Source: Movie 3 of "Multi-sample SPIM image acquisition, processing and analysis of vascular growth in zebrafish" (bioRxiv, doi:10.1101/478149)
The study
The authors image up to five live zebrafish embryos at once by light sheet microscopy over several days, and segment the blood vessels automatically to measure vascular volume. Embryos carry Tg(kdrl:EGFP), marking vessel walls, and Tg(GATA1a:dsRed), marking red blood cells, which served to train the segmentation. They are immobilised with α-bungarotoxin RNA and embedded in 0.1% agarose in plastic tubes.

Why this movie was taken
It displays the segmentation and its regional annotation in one embryo. It is a 3D surface rendering, not raw fluorescence, in a single panel. Colours are region labels, not markers: orange, head vasculature; turquoise, tail vasculature; light turquoise, caudal vein plexus within the tail; grey, unannotated segmented signal. Regions were outlined at the last time point, tracked backwards and checked by hand. The grey-black gradient is the rendering background. The printed clock runs from 17:30 to 68:45 h, probably hours post fertilization (imaging began around 17 hpf), about 25 min per frame (inferred). No scale bar is visible.

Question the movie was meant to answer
How do the shape and extent of the segmented vasculature, overall and in each annotated region, change with time, if at all?

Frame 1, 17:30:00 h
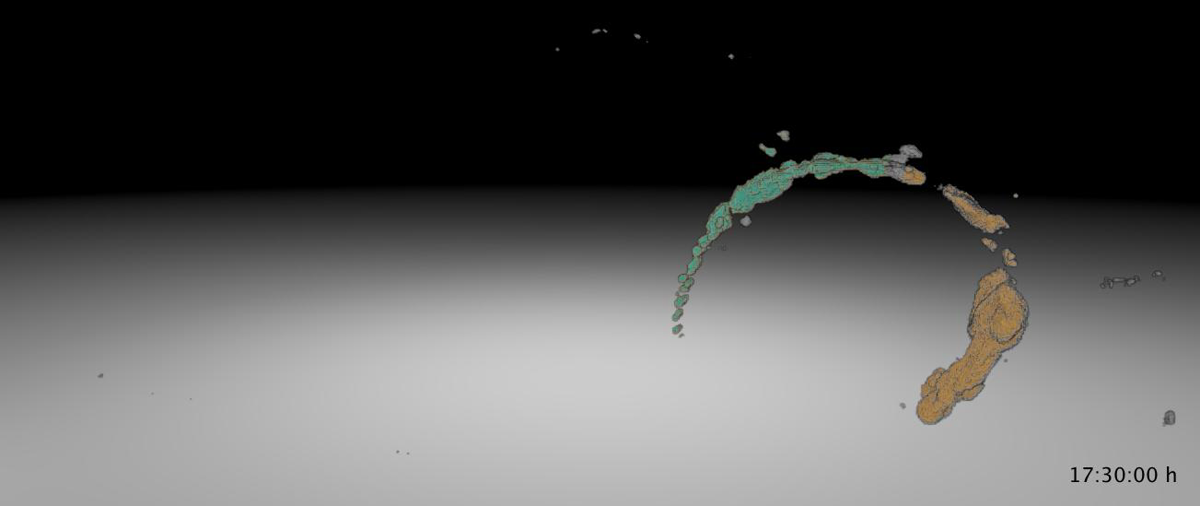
The system is the first vascular network of a zebrafish embryo. Angioblasts, endothelial precursors from the lateral plate mesoderm, gather at the midline and assemble the dorsal aorta and cardinal vein, while separate cranial groups build the head vessels and contribute endocardium. In zebrafish generally, intersegmental vessels then sprout from the aorta, blood begins to flow at about 24-26 hpf, and the tail vein sprouts ventrally into the caudal vein plexus. The kdrl reporter marks endothelial cells, and the segmentation turns that signal into surfaces, so the experiment can ask how much vasculature each region gains, and when.

At 17:30, the embryo is probably still assembling its main axial vessels, before circulation. The trunk-tail vasculature is a single thin, beaded cord that breaks into small pieces toward the tail tip, as expected if angioblasts are still coalescing and axial assembly lags posteriorly. Its arc probably follows the body curled around the yolk. No intersegmental branches or separately annotated caudal plexus are visible. The head region already holds the bulkiest domain, probably packed cranial and endocardial precursors, with fragments trailing toward the trunk. The gaps may be true discontinuities or cells whose young reporter is too dim to segment, and these surfaces cannot show lumens or flow.

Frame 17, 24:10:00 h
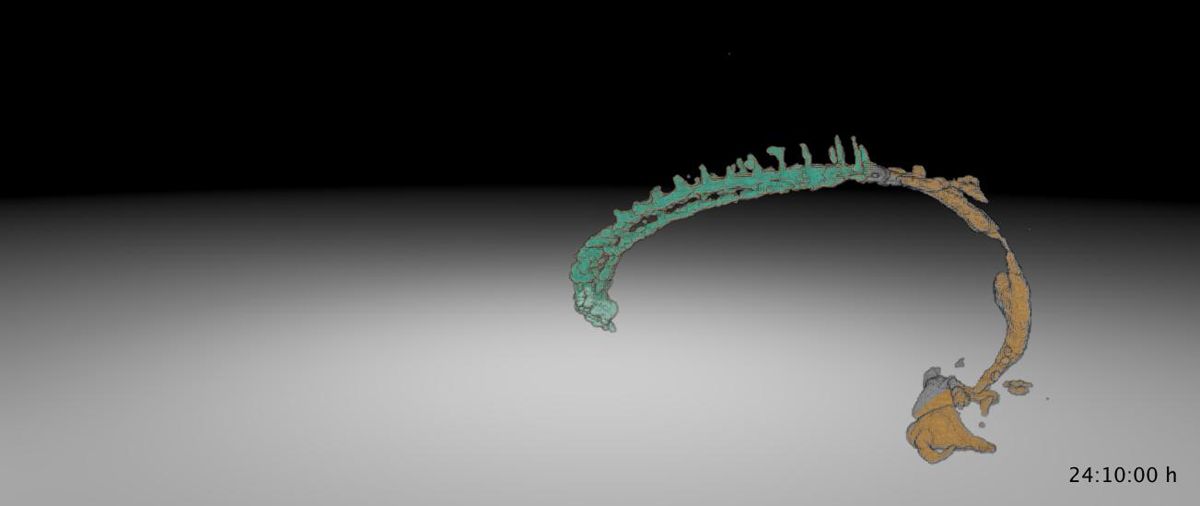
The embryo shifts from assembling axial vessels to branching them. The beaded tail angioblasts first join into a continuous cord, and from about 22 h that cord resolves into dorsal and ventral strands with gaps between them, probably aorta and cardinal vein. In zebrafish, venous-fated cells can segregate ventrally from a shared precursor cord, though a vein brightening late would look similar.

Intersegmental sprouts then rise dorsally in a head-to-tail wave: by 24:10 they are longest near the trunk and mere buds posteriorly, as expected if somite-derived VEGF draws out tip cells while Notch restrains their neighbours. One hooked sprout is early, at 20:50, perhaps incorporating a detached fragment already lying there.

At the tail tip, an isolated cluster appears by 18:45, enlarges and joins the cord by about 22 h; it is the future caudal plexus, still compact. The single head domain separates between about 20:25 and 22:30 into a compact, lobed front body and a slender column behind it, and the column gains a thin link toward the trunk. Cranial and endocardial precursors are probably parting here, although which body holds which is a guess. The newly unannotated part of the front body is mostly a labelling change, not vessel loss.

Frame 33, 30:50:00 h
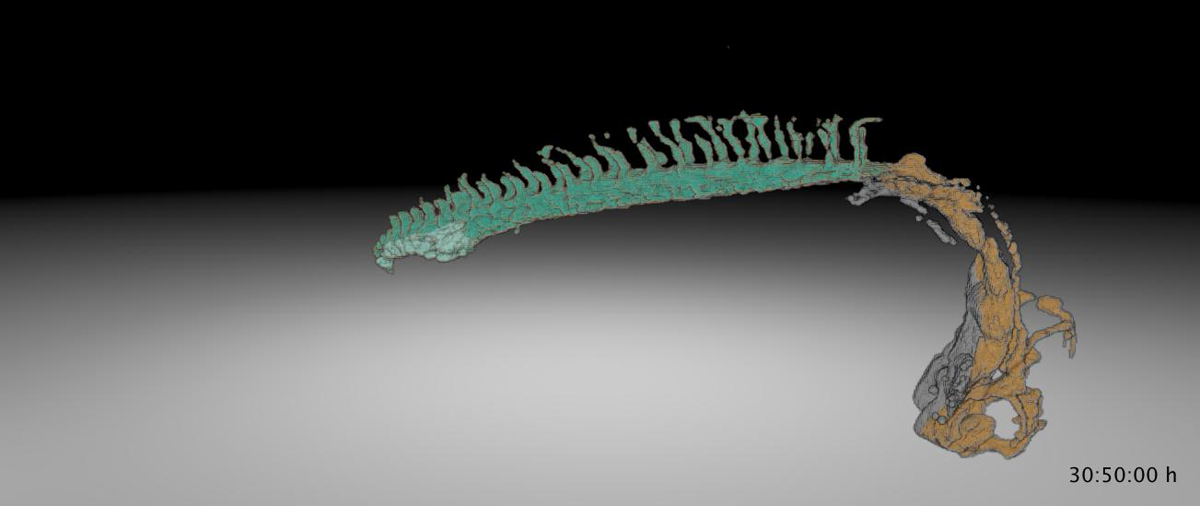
The trunk and tail vasculature now lengthens with the body while sprouting spreads to its end. The tail uncurls and extends steadily, and intersegmental sprouts line it almost to the tip by 28:45. By 30:50 the trunk sprouts are tallest, and some bend or widen at their tips. Tip cells have probably reached the dorsal neural tube and are turning to meet neighbours; a few mid-trunk tips already touch, but no continuous dorsal vessel exists yet.

The gaps between aorta and vein close toward the tail as both thicken, probably through lumen expansion and added endothelium, though segmentation could merge close walls. The caudal plexus stretches from a compact clump into a ventral band, consistent with venous sprouting, which in zebrafish is BMP-driven.

In the head, an open arc closes into a ring between 27:30 and 28:45, probably around the eye, and isolated fragments give way to a connected branch. The unannotated domain beside it expands and may include the heart. A second unannotated outgrowth appears beneath the head-trunk junction by 27:30 and spreads onto the yolk as fragments. This is where the common cardinal vein leaves the axial veins, so it is probably that vein's first endothelium.

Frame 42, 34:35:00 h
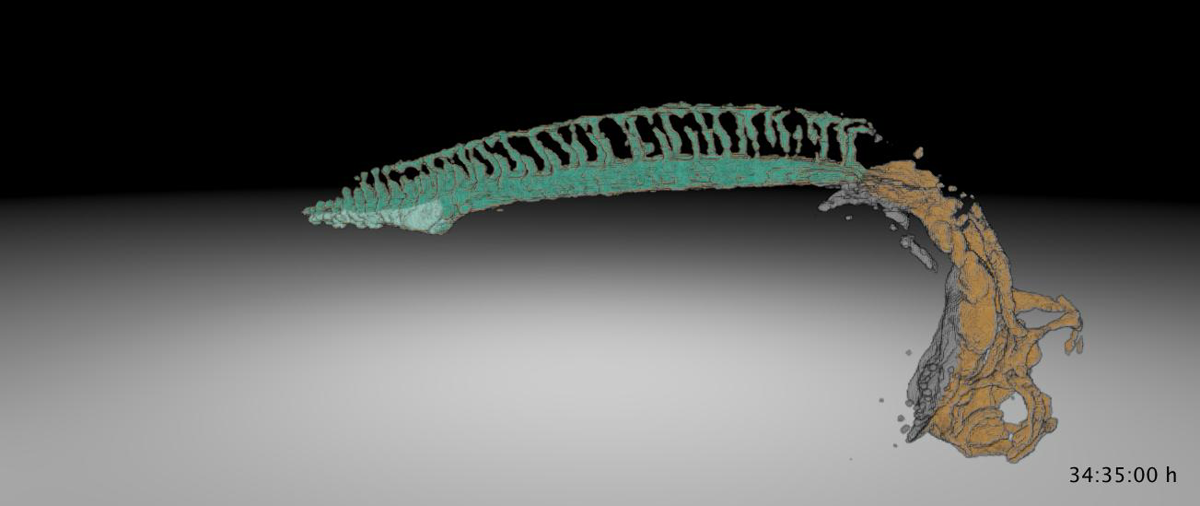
The intersegmental sprouts now fuse into a second longitudinal vessel, turning a row of dead-end branches into a ladder. Tips along the trunk spread into T shapes and bridge to their neighbours, first in mid-trunk and then tailward. By 34:10 a nearly continuous dorsal rail spans much of the trunk and tail, and by 34:35 only the shortest sprouts near the tail tip stand free. This is the dorsal longitudinal anastomotic vessel. In zebrafish, tip cells meet through filopodia and build VE-cadherin junctions before their lumens connect, so a joined surface does not prove flow. The foremost trunk end remains fragmented, so joining does not strictly follow sprout age, unless weak signal hides links there.

The tail keeps straightening and lengthening, drawing the caudal plexus into a tapered band with a deeper ventral bulge at its trunkward end. Head vessels consolidate: dorsal fragments merge and the presumed eye ring narrows, probably as endothelium is added. The unannotated domain thins, perhaps through heart movement or reduced detection rather than regression.

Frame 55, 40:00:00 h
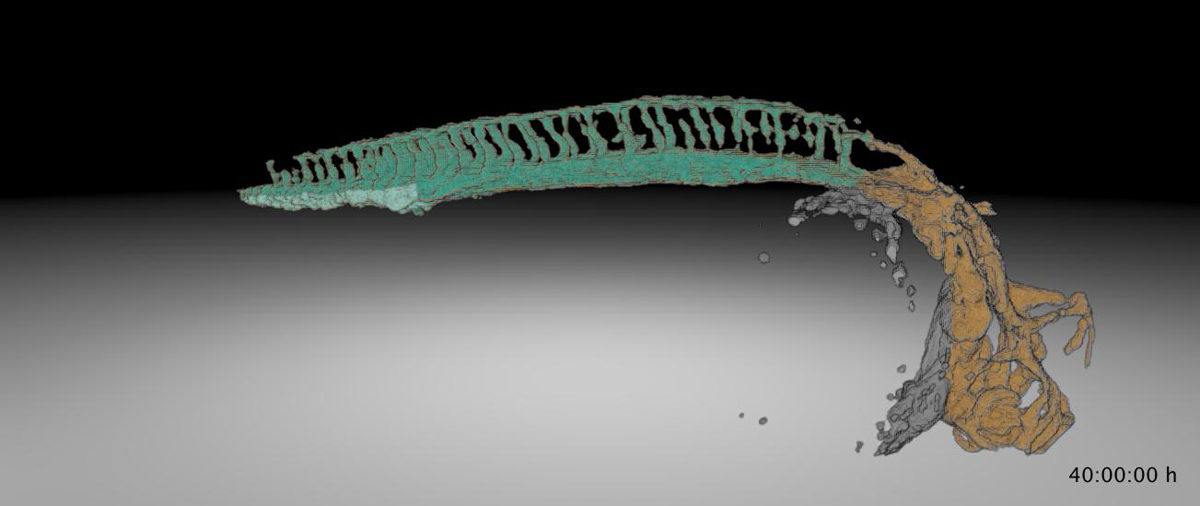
The embryo now extends and links vessels it has already laid out. The tail keeps lengthening, and its intersegmental sprouts grow taller in head-to-tail order, so the dorsal vessel closes tailward and only the last few sprouts stand free by 40:00. At the trunk front, the gap left earlier also closes: from about 38:20 a strand joins the dorsal vessel to the head vasculature, enclosing a loop by 40:00. In zebrafish, secondary venous sprouts begin remodelling this ladder around now, but the surface cannot separate arteries from veins.

The caudal plexus stretches into a longer band and its ventral bulge flattens, probably because tail elongation spreads endothelium along the axis.

In the head, the presumed eye ring gradually fills and its opening is subdivided, consistent with vessels growing over or into the eye, while a hooked branch lengthens. Beneath the head-trunk junction, the unannotated tissue expands into a beaded arc over the front of the yolk. It is most likely the common cardinal vein: raw fluorescence from the same study shows paired endothelial columns descending the yolk from this point at 36-40 h, and in zebrafish these veins begin as open-ended tubes that advance by collective endothelial migration [PMC13404086]. The beads ahead of the arc may be leading endothelial cells.

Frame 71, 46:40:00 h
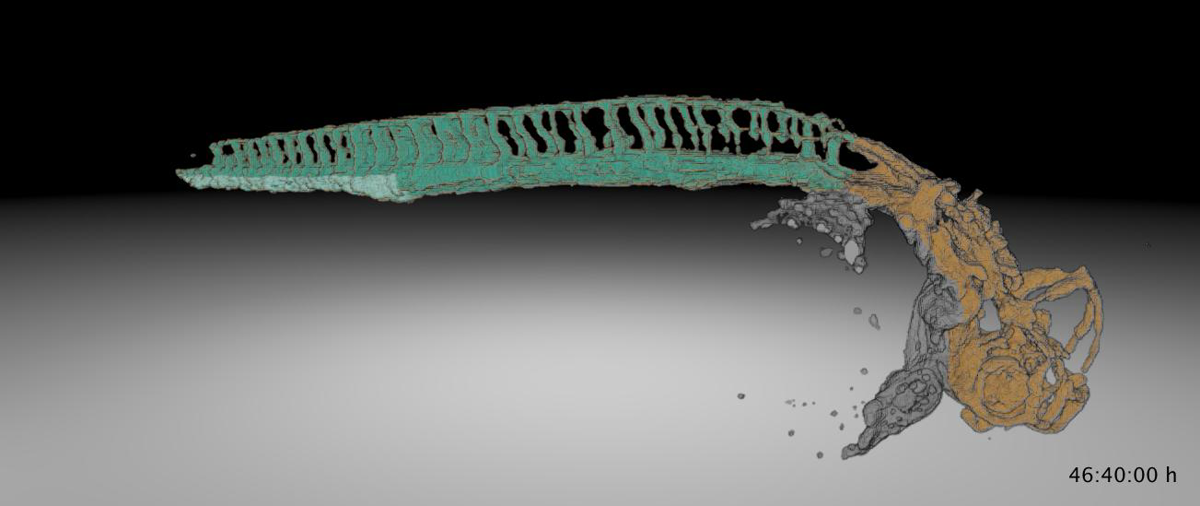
The vascular ladder nears completion at the tail, while new growth shifts to the head and yolk. The last caudal intersegmental sprouts rise and join their neighbours in head-to-tail order, so by 46:40 the dorsal vessel runs almost to the tip. Most lengthening now occurs in the posterior tail: the caudal plexus extends with it into a long, flat band, with little ventral deepening, probably through endothelial growth and stretching together. Filled spaces between mid-tail rungs are more likely merged surfaces than vessel sheets.

In the head, the hooked branch extends as paired strands and curves back almost to the vessels near the eye, probably forming a dorsal cranial loop, perhaps venous.

Over the yolk, the presumed common cardinal vein thickens from a beaded arc into a denser sheet, with an arm reaching tailward and loose beads ahead of its ventral edge. This fits an endothelial sheet migrating toward the heart, which in zebrafish makes contact by about 50 hpf [PMC13404086]. The subintestinal plexus is a less likely identity, because it arises from the posterior cardinal vein farther back along the trunk. Near the head, the other unannotated domain rounds into a lobed body, making endocardium more plausible, though part of its apparent gain is head tissue losing its label.

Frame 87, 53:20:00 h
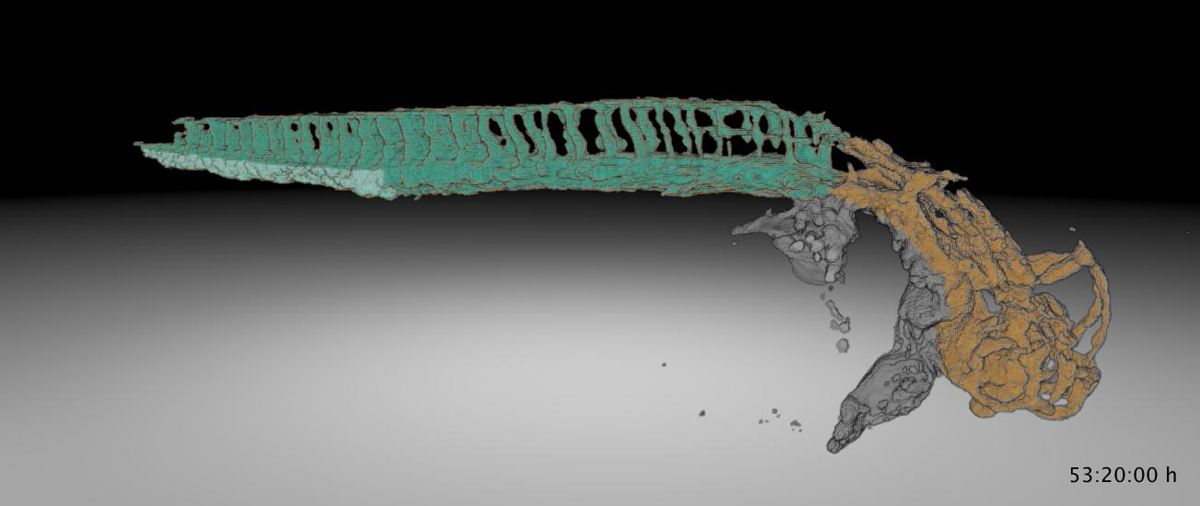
The trunk network is now being elaborated while the tail is still extending. The posterior tail lengthens steadily, the dorsal vessel pushes past the last rung, and the caudal plexus stretches with it, deepening only slightly. Openings between posterior rungs close progressively from the ventral side, leaving small dorsal holes. Widening vessels may contribute, but continuous sheets are not real anatomy, so merged left and right vessels or background signal probably inflates apparent tail volume.

In the front trunk, short bridges midway up the rungs, at first confined to the foremost ones, spread tailward and are clearest by 53:20. In zebrafish, parachordal lymphatic precursors lie at the horizontal myoseptum by about 48 hpf [PMC6397306], so these may be parachordal cells, though merged neighbours could look similar.

Over the yolk, the presumed common cardinal vein descends ventrally as a beaded sheet, and scattered fragments ahead of it resolve into a chain, as expected of endothelium advancing toward the heart. A smooth patch appears behind the sheet from about 48:20 and grows. In raw movies from this study a diffuse haze lies in that part of the yolk, so the patch may be yolk signal rather than vessel. The presumed heart changes little. Head vessels thicken and fill gaps, while the dorsal cranial loop appears to meet the vessels near the eye.

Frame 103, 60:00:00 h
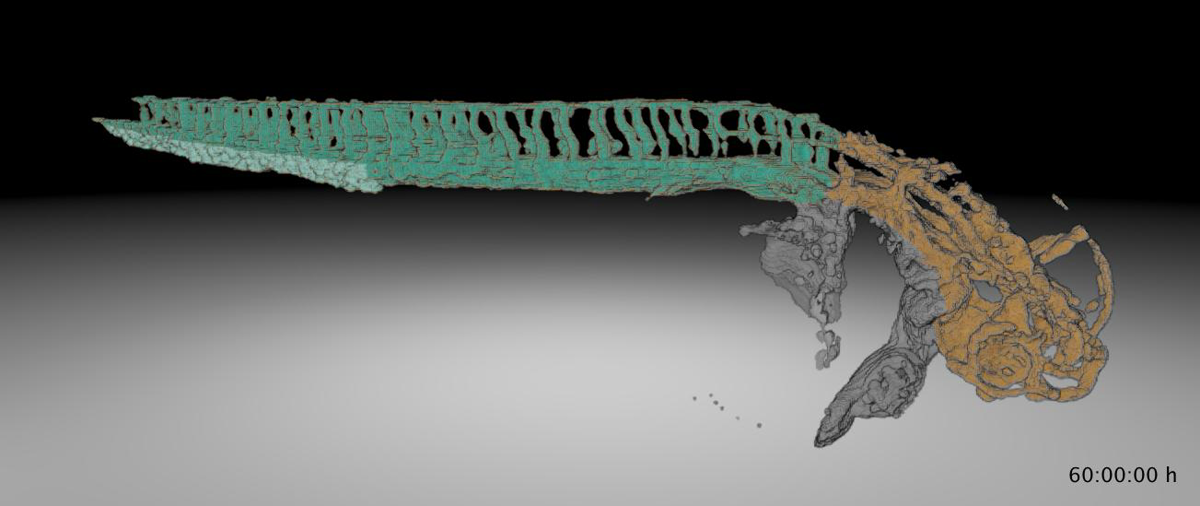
The network is now mostly extending and refining rather than adding vessels. The posterior tail keeps lengthening and the caudal plexus stretches with it, its depth little changed, so regional gain here still largely follows tail growth. Openings between posterior rungs repeatedly close and reappear within an hour or two, and several are open at 60:00. That is too reversible for vessel growth and points to segmentation merging. The midway bridges in the front trunk persist, which favours real parachordal cells, though it does not prove their identity.

Over the yolk, the presumed common cardinal vein tapers ventrally and the chain below it gathers into a short strand close to its tip. This fits leading endothelial cells being caught up by the sheet behind them, although a shrinking yolk could also bring them together. The smooth patch beside it enlarges, so the apparent gain in this region is partly of doubtful origin.

In the head, concentric contours sharpen at the presumed eye, probably circumferential ocular vessels, and gaps separate longitudinal strands behind it. The dorsal cranial loop looks slimmer, by remodelling or weaker detection. A short detached piece behind its top persists from about 55 h; it is probably part of a dorsal midline vein that is otherwise too faint to segment. The presumed heart is largely unchanged.

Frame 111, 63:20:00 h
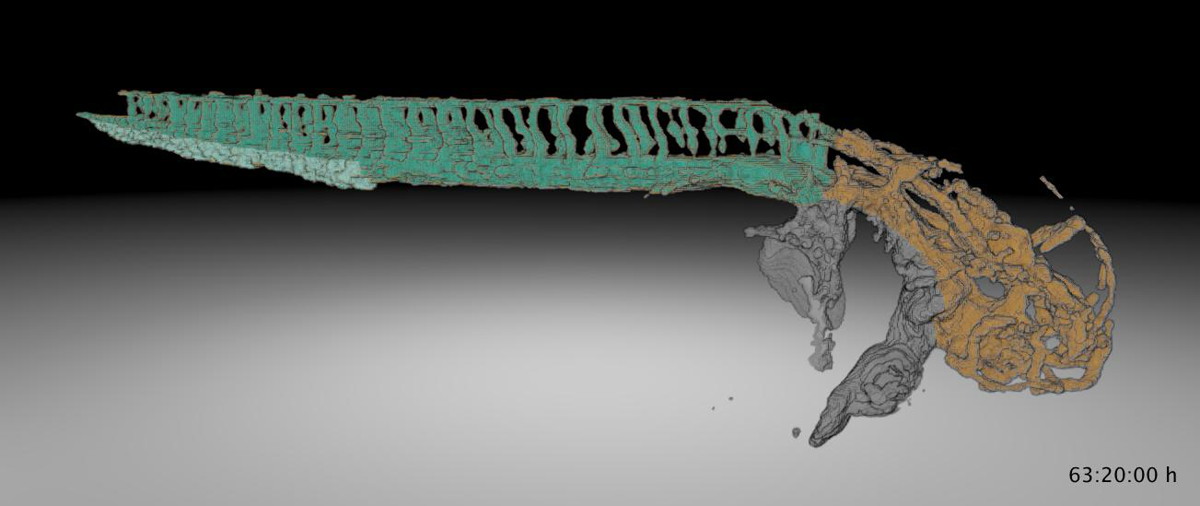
The network stays in slow extension, with its layout largely fixed. The tail tip moves gradually farther from the trunk, and the caudal plexus elongates slightly without deepening, so its endothelium is probably still being carried and added along the growing axis. At the far tail, small openings between the last rungs multiply and stay open from about 61:40. Because they persist, they may mark intersegmental vessels being spaced apart by elongation; farther forward, openings still flicker, as expected from merging.

Over the yolk, the beaded strand below the presumed common cardinal vein joins its tip by about 61:15 and remains attached. The vein's endothelium has probably reached cells that lay ahead of it, extending the duct ventrally, although a brighter link could look the same. No surface yet bridges this tip and the presumed heart, so the venous inflow is not shown as complete.

The dorsal cranial loop stays thin, compatible with remodelling or weak detection. The presumed heart keeps its shape. Specks over the yolk come and go too quickly to be vessels; they may be moving blood cells or segmentation noise.

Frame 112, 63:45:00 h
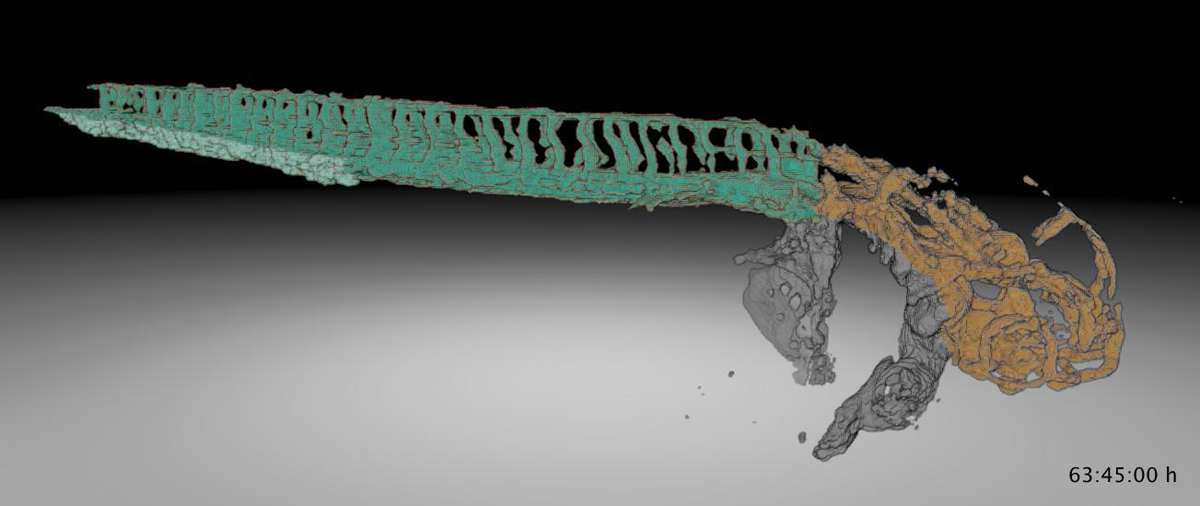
The embryo most likely shifts posture here, rather than growing in a burst. Within one 25-minute step the head straightens on the trunk: the angle between their axes closes by about 8-10 degrees, after changing only a few degrees over the preceding three hours. Most of the tail tip's sudden displacement comes from the trunk moving and tilting as a whole or turning slightly in the agarose; the projected trunk-tail length rises only about 2%, and the caudal plexus moves with it and keeps its depth. Sudden endothelial proliferation is not needed.

Over the yolk, the presumed common cardinal vein now shows several rounded beads against the smooth patch behind it. They are raised surfaces like those seen on the sheet earlier, probably endothelial or blood cells, and not openings in a vessel mesh; the new viewing angle exposes them.

The dorsal cranial loop breaks near its top and its rear limb separates from the head vessels, more likely weak signal than regression. The presumed heart keeps its overall form, but a notch and a small gap appear in the wall facing the yolk, again at the moment the view changes. The openings between posterior intersegmental vessels do not clearly increase.

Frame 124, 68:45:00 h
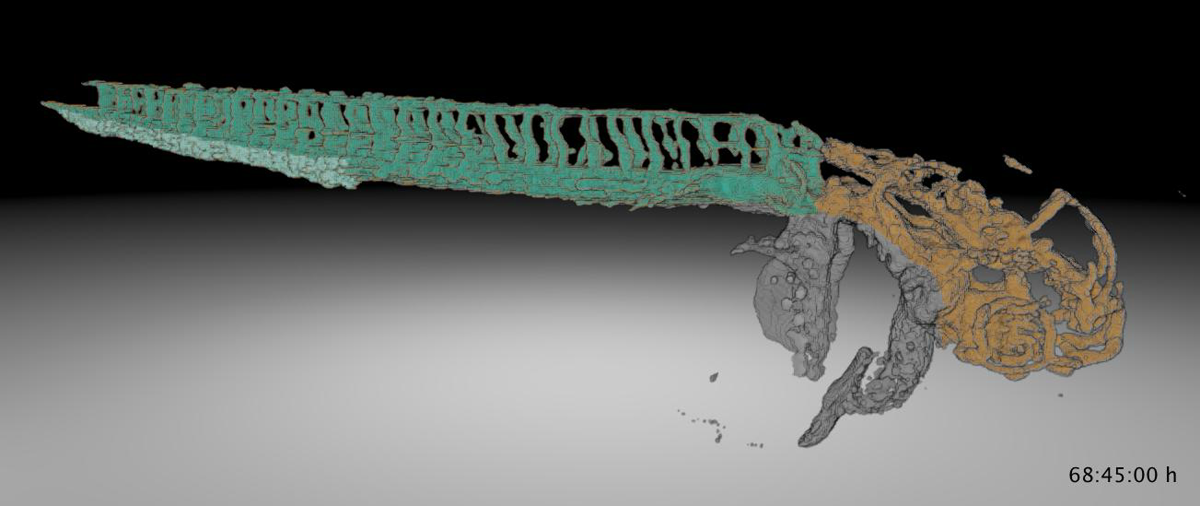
The presumed heart changes most now, while axial growth almost stops. Its rounded body opens on the side facing the yolk. The gaps fluctuate from one time point to the next, nearly closing at 64:10 and 65:50 and enlarging at 64:35, 65:00 and 66:15, while becoming larger overall, so that from about 67 h two limbs stand out around a ragged opening. In a beating heart, images taken every 25 minutes catch different phases, which could explain the fluctuation; a thin, moving wall falling below the segmentation threshold after the posture change could explain the trend. Looping or rotation of the chambers remains possible. Tissue loss cannot be inferred.

The dorsal cranial loop becomes continuous at its top by 65:25, and its detached limb rejoins the head vessels by about 66:15 and stays joined. This supports weak signal, or completed anastomosis, over regression. Over the front trunk a short hooked vessel becomes distinct by about 67 h, perhaps the early loop of the pectoral fin.

The presumed common cardinal vein keeps its beads and its outline narrows slightly, perhaps as the yolk shrinks. The head-trunk angle settles by about 66:15. The tail tip barely advances and the caudal plexus keeps its shape and nearly its length, so the axial network has nearly plateaued.

